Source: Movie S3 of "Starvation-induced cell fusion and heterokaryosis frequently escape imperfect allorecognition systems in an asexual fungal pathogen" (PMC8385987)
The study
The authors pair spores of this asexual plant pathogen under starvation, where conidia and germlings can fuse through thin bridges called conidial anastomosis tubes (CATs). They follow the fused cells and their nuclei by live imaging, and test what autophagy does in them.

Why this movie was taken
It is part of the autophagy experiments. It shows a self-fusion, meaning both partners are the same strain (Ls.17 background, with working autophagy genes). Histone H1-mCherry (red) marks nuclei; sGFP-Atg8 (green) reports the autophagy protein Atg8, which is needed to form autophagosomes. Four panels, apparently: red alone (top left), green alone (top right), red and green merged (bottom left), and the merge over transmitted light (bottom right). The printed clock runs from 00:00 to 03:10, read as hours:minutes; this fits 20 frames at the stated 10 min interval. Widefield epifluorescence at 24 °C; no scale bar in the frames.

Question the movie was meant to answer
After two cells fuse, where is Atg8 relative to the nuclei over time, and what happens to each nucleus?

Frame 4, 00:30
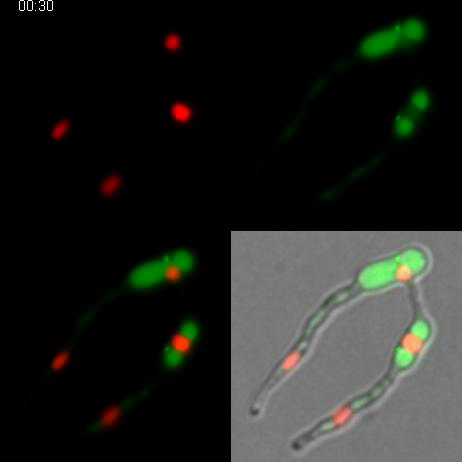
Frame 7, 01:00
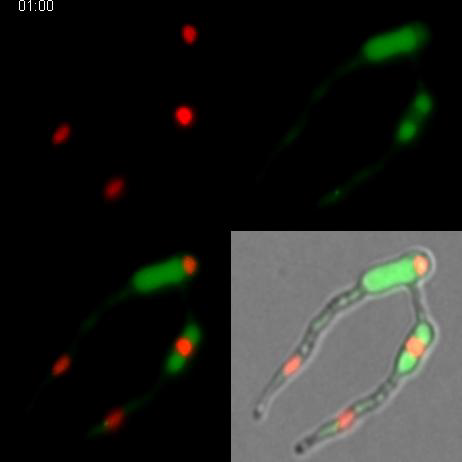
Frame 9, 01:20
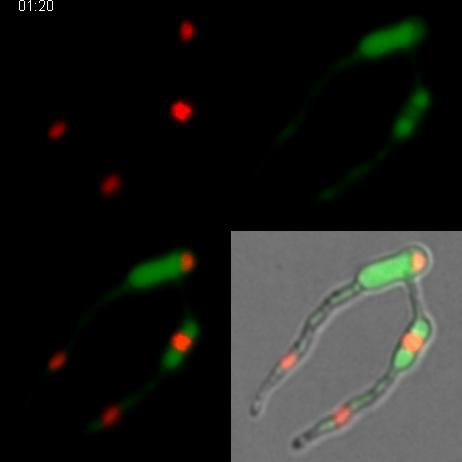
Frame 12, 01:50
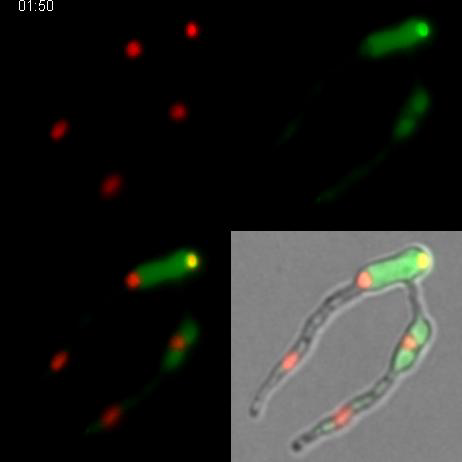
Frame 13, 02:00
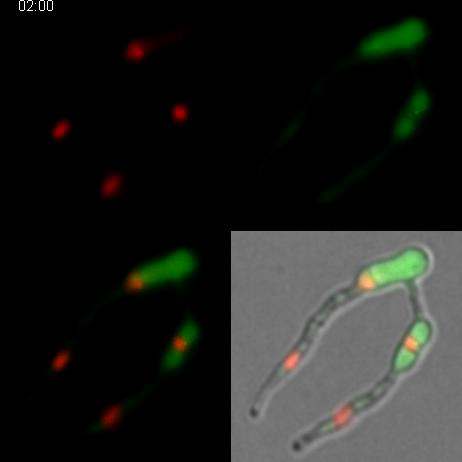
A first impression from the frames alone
The nucleus that is later destroyed was already cupped by a nucleus-sized Atg8 crescent 90 min earlier, long before the partner nucleus divided or crossed. Seen: at 00:20 a bright sGFP-Atg8 crescent, about as wide as the nucleus, overlaps its inner side. It is gone at 00:30 and the nucleus survives. The only other nucleus-sized Atg8 structure, at 01:50, forms on the same nucleus, which is gone at 02:00. Inference: the recipient's nucleus may be targeted before any extra nucleus arrives, with a first attempt that fails, so a second nucleus would not be the initial trigger; bridge formation itself or the nucleus's own state could be. Widefield overlap leaves open that the 00:20 structure held other cargo between the two vacuoles.

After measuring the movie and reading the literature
Early Atg8 crescent on a later-destroyed nucleus
In one fused pair of fungal spores, a recycling protein briefly formed a crescent over one side of a nucleus about 90 minutes before that nucleus was destroyed; the paper's own figure marks it with an arrow, and the overlap is no greater than chance placement in that small cell could give.

The tests that the claim needs are missing or do not support it. There is one crescent, in one frame, in one fused pair. No other supplied movie has an Atg8 reporter (two opened), and there are no unfused or 3D controls with a nuclear marker. The one test that could be run went against it: moved at random within the conidium, the same crescent overlaps the nucleus as much in 12% of placements, and in 38% of those centred outside the vacuoles.

When starved Verticillium spores fuse, one cell may send a daughter nucleus through the bridge, and the recipient's own nucleus is then destroyed by autophagy. The crescent itself is real. At 00:20 a bright C of Atg8, about 11 pixels across, lies against the 13-pixel nucleus that is later lost, its hollow towards it. It is absent before and gone at 00:30; the first two frames are one repeated image. It overlaps 42% of the nucleus, from one side. The structure at 01:50 covers 99%.

Outcomes differ too. After 01:50 the nucleus vanishes and vacuolar histone signal rises from 0.47 to 8.1. After the crescent it stays below 0.7. Nuclear red falls for 30 minutes, with a slight vacuolar rise at 00:50, then recovers. No lasting chromatin loss is detected.

Atg8 contact does not by itself doom a nucleus: of six bright contacts in 79 nucleus-frames, four are small and on two nuclei that survive. Against my reading, the only two nucleus-sized structures are both on the nucleus that dies, and the crescent faces it. I favour an ordinary starvation autophagic structure in the crowded gap between vacuoles (60%) over an aborted nuclear phagophore (27%); these weights are judgement. Cargo, cause and trigger are untested, and nuclear identity between 10 min frames is inferred.

The source paper already displays the observation: Fig. 6a is this cell, with the crescent arrowed at 10' and the late structure at 100'. Its legend treats both as a ring around the sequestered nucleus. The paper calls degradation division-triggered, yet reports Type III fusions in which the resident nucleus is lost before the other migrates. Figs. 6b, S1, S2 and S4 show no second case. In Aspergillus oryzae, Atg8 crescents become rings around whole nuclei before loss.

What is left as new is the gap in this one pair: contact, release, survival, then engulfment. One-minute 3D imaging of many fused pairs and of unfused germlings would decide it. Low interest.

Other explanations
(1) Phagophore on the nucleus that aborted (first reader), about 27%. For: size, concavity, 2 of 2 large structures on the doomed nucleus, Aspergillus precedent. Against: n = 1 frame; overlap within chance placement; no ring stage seen; Atg8 also at surviving nuclei. 
(2) Piecemeal nucleophagy, about 6%. For: red falls to about two thirds by 00:50, when vacuolar red is slightly raised (0.64). Against: both recover. 
(3) Atg8 at a vacuole contact or fusion site, about 6%. For: the two bodies it lay between appear merged by 00:50 (by eye). Against: concavity faces the nucleus. 
(4) Imaging artefact, about 1%. Against: localised, in single and merged panels, and arrowed in Fig. 6a. 
Identity: the nucleus shifts about 17 px between 00:50 and 01:00, and the migrant enters between 01:30 and 01:40. The apical nucleus stays within 1 px with similar area (149, 141 px), so continuity is likely, but a swap within 10 min is not excluded. 
Trigger: even under rival 1, one crescent cannot separate bridge formation, nuclear state and starvation.

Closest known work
PMC8385987 (opened; source): same cell, same crescent arrowed in Fig. 6a; Type III already shows loss before the partner nucleus crosses. Left over: the gap between early contact and engulfment, and any aborted attempt.
PMC3004950 (opened; nearest other paper): Aspergillus oryzae, Atg8 crescents mature into rings around whole nuclei, the ring disappears, histone spreads through the vacuole. Same as 01:50-02:00 here; differs in that the crescent is followed to a ring, without cell fusion; no failed crescent in the passages read.
PMC8139932 (passages opened): V. dahliae nuclear migration through the bridge, then loss of one nucleus; no Atg8 in the passages read.
PMC4383479 (passages opened): cites Fusarium oxysporum resident-nucleus degradation after fusion, in contrast to Epichloë.
PMC11335778 (abstract only): whole nuclei in autophagosomes in A. oryzae.
PMC4502657 (recalled Fusarium autophagy paper; not in the open collection): not tested.

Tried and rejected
Overlap beyond chance: not shown (12% of all placements, 38% outside the vacuoles match it). Exclusive marking of the doomed nucleus by Atg8: rejected for small structures (4 of 6 contacts are at surviving nuclei), not rejected for nucleus-sized ones (2 of 2 on the doomed nucleus). Lasting piecemeal chromatin loss: red dips, then recovers. Ring engulfment at 00:20: only 42% covered, r = 0.02. Spliced or duplicate frame at 00:20: frames 1 and 2 are duplicates, frame 3 is not. Replication: no other movie with Atg8. Unfused-cell and 3D controls: cannot be run with these data. Search for aborted phagophores: no fungal nuclear case.

